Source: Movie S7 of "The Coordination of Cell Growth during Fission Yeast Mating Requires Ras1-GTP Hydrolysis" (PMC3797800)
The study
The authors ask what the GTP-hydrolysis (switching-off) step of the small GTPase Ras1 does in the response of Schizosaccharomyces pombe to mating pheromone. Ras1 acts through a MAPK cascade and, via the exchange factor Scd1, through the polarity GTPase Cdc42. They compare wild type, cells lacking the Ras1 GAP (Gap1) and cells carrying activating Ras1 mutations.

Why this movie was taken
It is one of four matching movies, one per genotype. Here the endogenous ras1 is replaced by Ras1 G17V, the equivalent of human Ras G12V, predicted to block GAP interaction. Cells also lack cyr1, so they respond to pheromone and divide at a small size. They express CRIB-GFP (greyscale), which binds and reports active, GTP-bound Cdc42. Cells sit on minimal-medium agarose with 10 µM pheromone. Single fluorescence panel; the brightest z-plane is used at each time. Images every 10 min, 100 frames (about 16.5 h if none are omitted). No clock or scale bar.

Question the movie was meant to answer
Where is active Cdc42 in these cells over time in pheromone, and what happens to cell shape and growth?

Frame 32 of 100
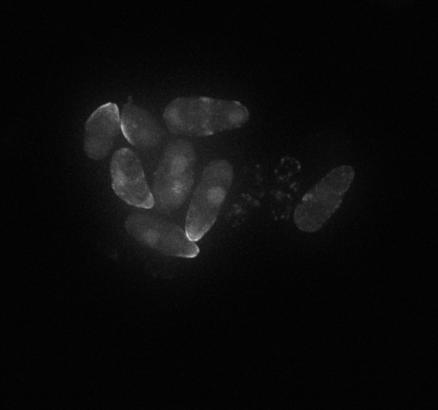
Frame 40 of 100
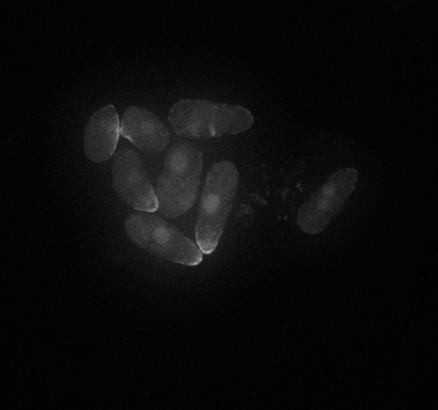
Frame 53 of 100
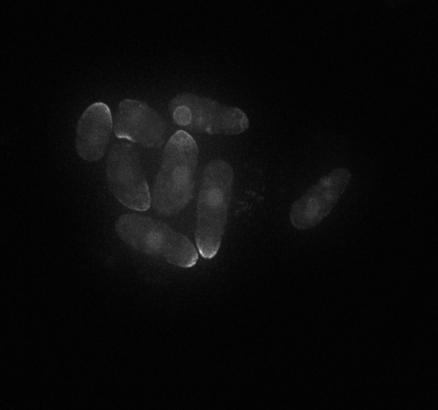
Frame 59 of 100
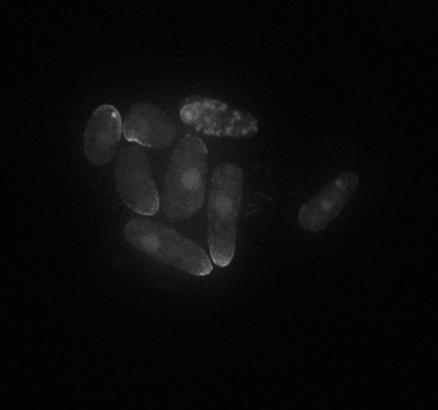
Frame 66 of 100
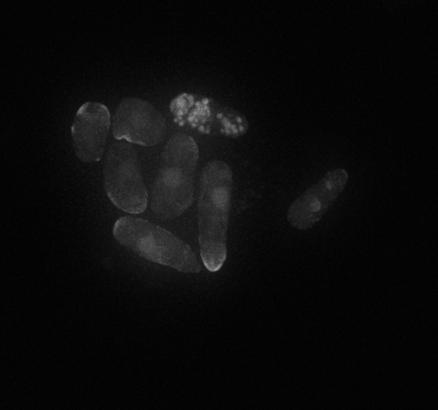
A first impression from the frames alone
Sharp-edged tip compartments and cross-lines behind Cdc42 caps, possibly membrane folds or ectopic wall plugs. Several caps are not simple rims. The tip signal fills a block or triangle with an abrupt inner edge. In the longer lower sister that edge is visible at 66-69, and a bright line crosses the cell at about the same place when it collapses at 71. A cross-edge also appears below its nucleus at 88. Inference: the tip may be partly partitioned by invaginated membrane, a repair plug or a septum-like wall, which could also help resealing. An en face view of a cap on the upper or lower cortex is the main alternative.

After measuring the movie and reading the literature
Brief bright lines cross one Ras-mutant yeast cell
In one of seven yeast cells that changed abruptly in this Ras-mutant movie, a thin bright line briefly crossed the cell, once as it shrank and once hours later, but the bright tips were ordinary graded caps and no lasting inner wall was seen.

What cannot be tested comes first: these movies carry no membrane or wall marker, no z-stack and no photobleaching, so neither a fold nor a barrier can be proved.

The reader saw sharp-edged compartments at fission yeast tips. The tip signal is real but graded. In the longer lower sister at frames 60-70 it fades smoothly from the apex, with no one-pixel step above 8% of cap amplitude, within the wild-type range. The caps do reach deeper than most wild-type ones, which I cannot explain fully. Compression blocks add straight edges, but do not account for most of the larger steps. The outer left daughter's bright block later becomes a cortical rim. I infer ordinary caps blurred from above and below, since each image is one chosen plane.

The cross-lines are stronger evidence. Of 53 frames of this cell, only 71 and 87 (scores 17.7 and 16.0) exceed the wild-type maximum of 11.9 in 56 frames; frame 72 (8.5) does not. A true septum scores 28.6-120 for ten frames on the same test. At 71 the apex pulls back and the cap disappears, and the nucleus brightens while the neighbouring nucleus does not. By 77 a cap is back at the apex. A lasting plug is therefore unlikely, and a brief membrane fold during volume loss is my leading inference at about 45%.

Several results count against it. Clean lines appear in only 1 of 7 abruptly changing cells, at 2 of 9 moments reviewed. The line at 87 came without a matching nuclear brightening and may be a Cdc42 band seen face-on, because a side patch forms in this region afterwards. The width change at 71 was small.

In Movie S8 one cell dims, shows a dark gap behind its tip at 34-36, and looks continuous by 37-40. Neighbours did not dim, but the gap stayed brighter than background outside, so separation is not shown and a vacuole fits.

The source paper reports lysis, shrinkage, vacuoles and wall deposits, and 85-86% death, but I found no mention of these lines. Fig 9 appears to label this field Q66L rather than G17V, so I make no claim about the exact mutation. Searches found no closer report. What is left as new is one cell with two brief lines: a weak lead.

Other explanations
Lasting septum or wall plug (about 7%): for, calcofluor wall deposits in mutant cells (Fig 4C); against, true septum scores 28.6-120 for ten frames here against one frame at 17.7, and the apex regains a cap. A wall without CRIB-GFP is not excluded.
Aborted ring or septum (about 15% for 71, 25% for 87): for, paired side signals at 88-91; against, no disc or division followed.
Cortical Cdc42 band seen face-on after a plane switch (about 20% for 71, 40% for 87): for, a side patch forms in this region at 91-100; against at 71, the line is thin and appears with collapse.
Vacuole or internal membrane edge (about 13%): for, the paper reports enlarged vacuoles; also a strong rival for the S8 gap. 
Compression artefact for the lines (under 3%): slanted and off the block grid.

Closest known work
Nearest opened: PMC3797800 (source): same cells; lysis, shrinkage, vacuoles and wall deposits known; left as new is only a brief crossing line in one recovering cell. PMC13108886 (opened, keyword passages): ras1.G17V prolongs cortical CRIB-GFP in mating; no collapse line in passages read. PMC10002279 (opened, keyword passages): glucan synthases at tips and septa under caspofungin; no such line in passages read. PMC4844282 (abstract only): reversible protoplast detachment from the wall, in plants. PMC13657213 (abstract only): drug-induced excess glucan at fission yeast tips.

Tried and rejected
Sharp cap edge as a wall: not supported by axial profiles. All edges as compression blocks: block borders over-represented about 25% for small steps, not for strong ones. Exposure jump at 71: rejected by neighbours. General link between collapse and line: not supported, 1 of 7 cells. Frame 72 as an independent line: dropped, inside wild-type range. S8 gap as empty wall space: not supported; its darkest value is 25 against 6-7 outside, so blur, thin cytoplasm or a vacuole remain; body dimming there (61 to 33) is not shared by neighbours. One structure for both lines: distances 33 and 45 px, unresolved. First segmentation was unreliable and not used.

